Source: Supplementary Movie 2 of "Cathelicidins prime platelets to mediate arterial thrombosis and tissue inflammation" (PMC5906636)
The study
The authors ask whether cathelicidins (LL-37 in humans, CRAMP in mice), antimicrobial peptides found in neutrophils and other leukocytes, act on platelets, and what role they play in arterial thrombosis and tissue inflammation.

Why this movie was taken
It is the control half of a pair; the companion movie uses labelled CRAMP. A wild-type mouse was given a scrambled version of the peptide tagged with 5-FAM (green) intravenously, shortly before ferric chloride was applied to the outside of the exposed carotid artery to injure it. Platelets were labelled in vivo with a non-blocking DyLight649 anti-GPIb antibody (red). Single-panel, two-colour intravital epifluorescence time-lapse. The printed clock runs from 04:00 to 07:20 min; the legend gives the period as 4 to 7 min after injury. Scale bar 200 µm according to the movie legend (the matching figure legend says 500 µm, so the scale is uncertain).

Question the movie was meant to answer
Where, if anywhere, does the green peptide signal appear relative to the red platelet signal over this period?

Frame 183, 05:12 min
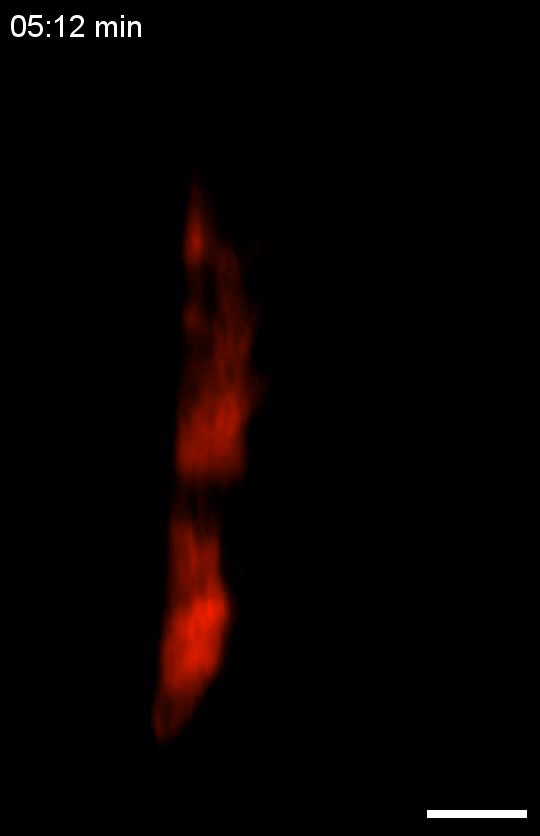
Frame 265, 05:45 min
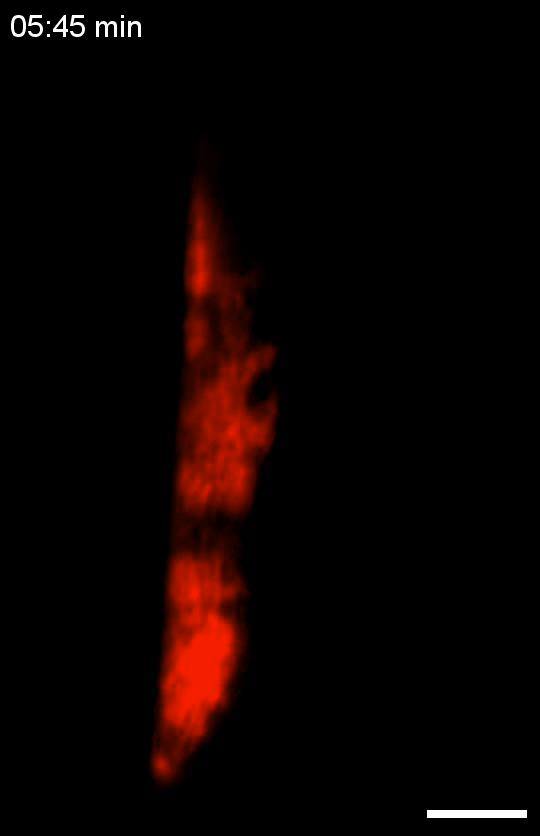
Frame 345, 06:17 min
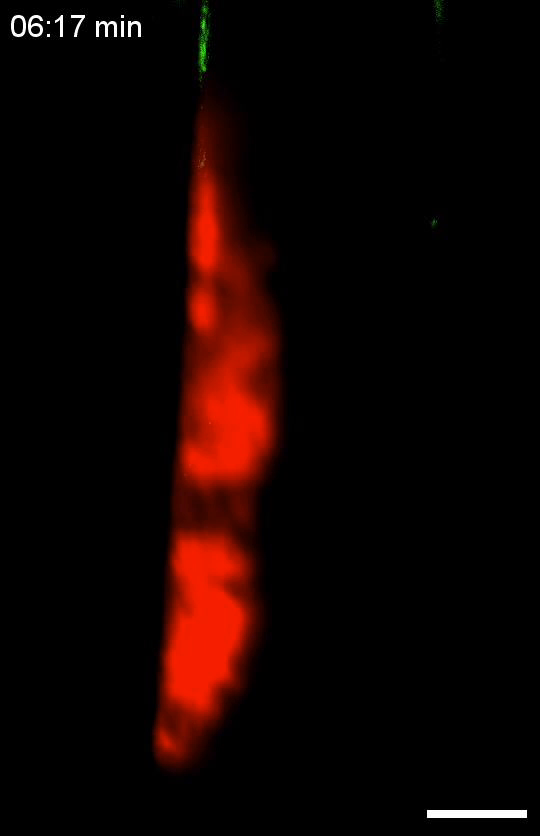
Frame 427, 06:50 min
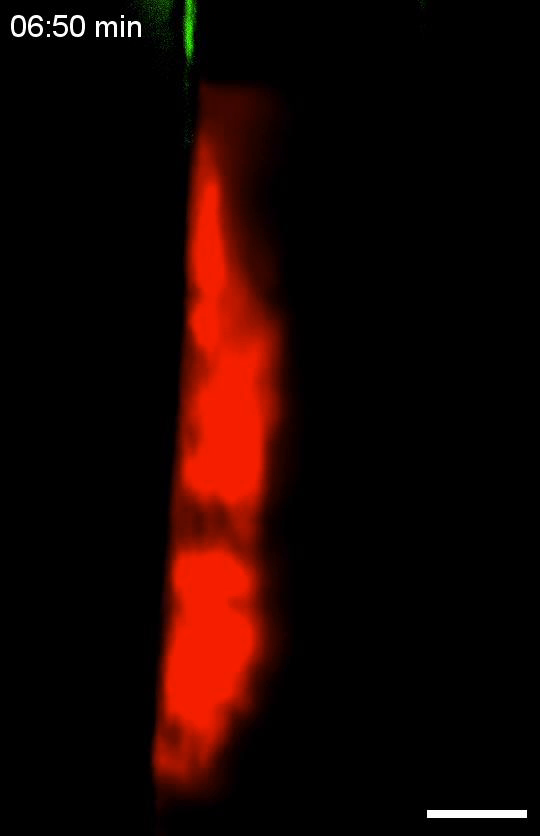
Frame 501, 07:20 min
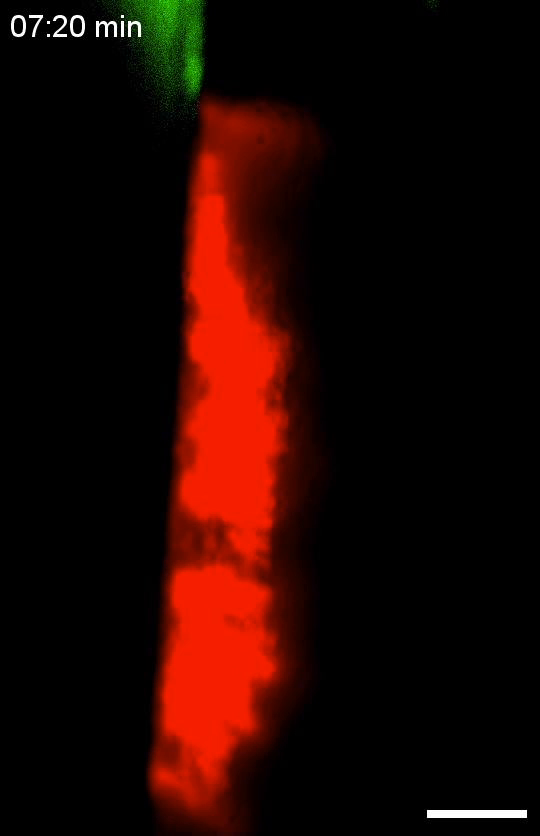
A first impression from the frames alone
The lower end of the 5-FAM streak marks, more than a minute ahead, where the platelets later stop. Seen: at 05:31 the dotted 5-FAM line ends well above the platelet tip, leaving a gap. Platelets later advance through that gap and stop by about 06:40 at a transverse edge almost level with the streak's end. Measured from the sparse neck, the streak's end stays at nearly the same distance from 05:31 to 07:20. Inference: one boundary that existed before the platelets arrived, probably the margin of the ferric chloride injury, ends both signals. Platelets adhere on the injured side, while 5-FAM or autofluorescence shows mainly on the other. Established knowledge: ferric iron can quench fluorescein-type dyes, and iron or haemoglobin deposits absorb its light. 5-FAM could therefore be under-detected inside the injured zone, which matters for reading this control as 'no peptide'. The companion movie, with signal over platelets, argues against complete suppression but not against partial loss.

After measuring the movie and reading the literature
Clot stops at a pre-existing line in the artery
In one movie of a chemically injured mouse carotid artery, a green signal along the vessel's flank ends at a fixed level, and the platelet clot grows up to that level about a minute later and stops there; the edge of the treated or surgically cleared stretch could explain both, and nothing shows that the iron hides the green dye.

What cannot be tested comes first: the ferric chloride patch is not visible, there is no uninjured or peptide-free animal, and no measurement of the dye with iron. The cause below is inference, and the observation rests on one movie.

The observation is real. A green streak on the artery's straight flank ends at a fixed place in the tissue. Against a green spot on the opposite wall, the end lay within 10 pixels of the same distance in 71 of 76 measurable frames between about 05:24 and 06:51, following the pulse. In 47 of 48 earlier frames the platelet front in the lumen was still more than 10 pixels short of it. The front then climbed and stopped as a transverse edge within a few pixels of the streak end on average.

Several measurements limit this. At 04:00 a faint platelet tip on the flank already came near the line, so movement there is partly a return. The streak comes and goes, mostly with the spot, so focus or the display floor decides when it is seen. Weak specks continue below the line in some periods, and diffuse green later spreads outside the flank.

The simplest reading is that platelets stop at the margin of the injured segment. The paper used a 1 mm2 ferric chloride paper, then rinsed, and another protocol says the injury border is easy to see. Green above the line may be dye or autofluorescence of untreated wall, or tissue left uncleared by surgery.

Other movies give mixed support. In Movie 4, stained with DiOC6 and without peptide, an early wall signal drops where the clot edge stands at 18 minutes; in Movie 3 it does not. Movie 4 was not corrected for drift, and its clot later shrank away from that line. In the peptide companion, green and red margins slant differently, and its green tip advances with the platelets. Chance remains possible.

The claim that iron quenches the dye is not supported. In the companion, green over platelets inside the injury exceeds that on the upstream flank, and bright wall spots there are no dimmer than upstream. Wall spots do become rarer downstream, so partial loss is open. Iron quenches calcein in cells, but that dye is an iron binder.

The passages and figures examined do not mention the streak, and Fig. 1e shows an empty green control panel. That does not overturn the paper's claim, because the streak lies beyond the platelets. A mouse without peptide, with the patch outlined, would settle it.

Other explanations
1. Dissection margin: leftover adventitia above the line gives the green, cleared and treated artery lies below (compatible with the best reading; about 45% as cause of the green end). For: green is on the flanks and spreads outside the vessel; a standard protocol strips adventitia before FeCl3. Against: never imaged directly.
2. Overlying object or illumination edge: about 10%. A fixed field stop is excluded (end y ranges 49-96 and follows the tissue, slope 1.01). An object moving with the tissue is not excluded; against it, green is seen above the line and the late red edge is granular and rounded.
3. Iron quenching, acid or absorption: about 10%. For: iron quenches calcein in cells; companion wall spots thin out downstream (32, then 12, 8 and 1 per 10^4 px early). Against: companion green over platelets in the injured zone exceeds the upstream strip (p95 142 against 32, one frame); the brightest early wall spots in the zone (48-61) are no dimmer than upstream (40); the control's own fiducial spot lies below the line. The first compares bound thrombus with wall and is not a like-for-like test, so partial loss stays open. The wall step in Movie 4 is not discriminating if iron dims other dyes too.
4. Chance coincidence of two unrelated edges in one animal: about 15%; supported by the mismatch in Movies 1 and 3.
5. Platelets pushing or masking the green: about 3%; the end does not move as the front nears.
6. Focus or display floor: explains when the streak is seen, not where it ends.

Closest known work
PMC4116643 (opened), nearest: FeCl3 carotid protocol. Same: injury is local to the filter paper, thrombi come to cover the entire injured area, 'the border of the injured area was easy to identify (not shown)', a normal proximal stretch stays visible, adventitia is stripped. Left as new: a second, green marker ending at nearly the same level before the platelets get there, in one animal. PMC5773836 (opened): calcein is quenched by iron in Caco-2 cells. Same: green dye lost to iron. Differs: calcein carries an iron-binding group that 5-FAM lacks (established knowledge), and no vessel. PMC7653917 (listing only): ligation-denuded carotid. No paper testing 5-FAM loss after FeCl3 appeared in nine searches (32 are those cited), limited to open-access titles and abstracts.

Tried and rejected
Neck registration failed early (shift at the +/-40 px limit), replaced by the opposite-wall spot; thrombus registration used only late. Red-to-green colour ratio to tell dye from autofluorescence: uninformative, 0.24-0.62. Companion margins, registered on a fixed spot (31.5 px drift): late red edge slopes from y 130 to 214 while early green half-height lies at 179, 169, 132, 148, 134; no coincidence. Companion green flank tip advances with and ahead of the red tip, part of it drift. DiOC6 movies: 1 of 2 shows an early wall step at a later clot edge. First registration script ran out of memory.

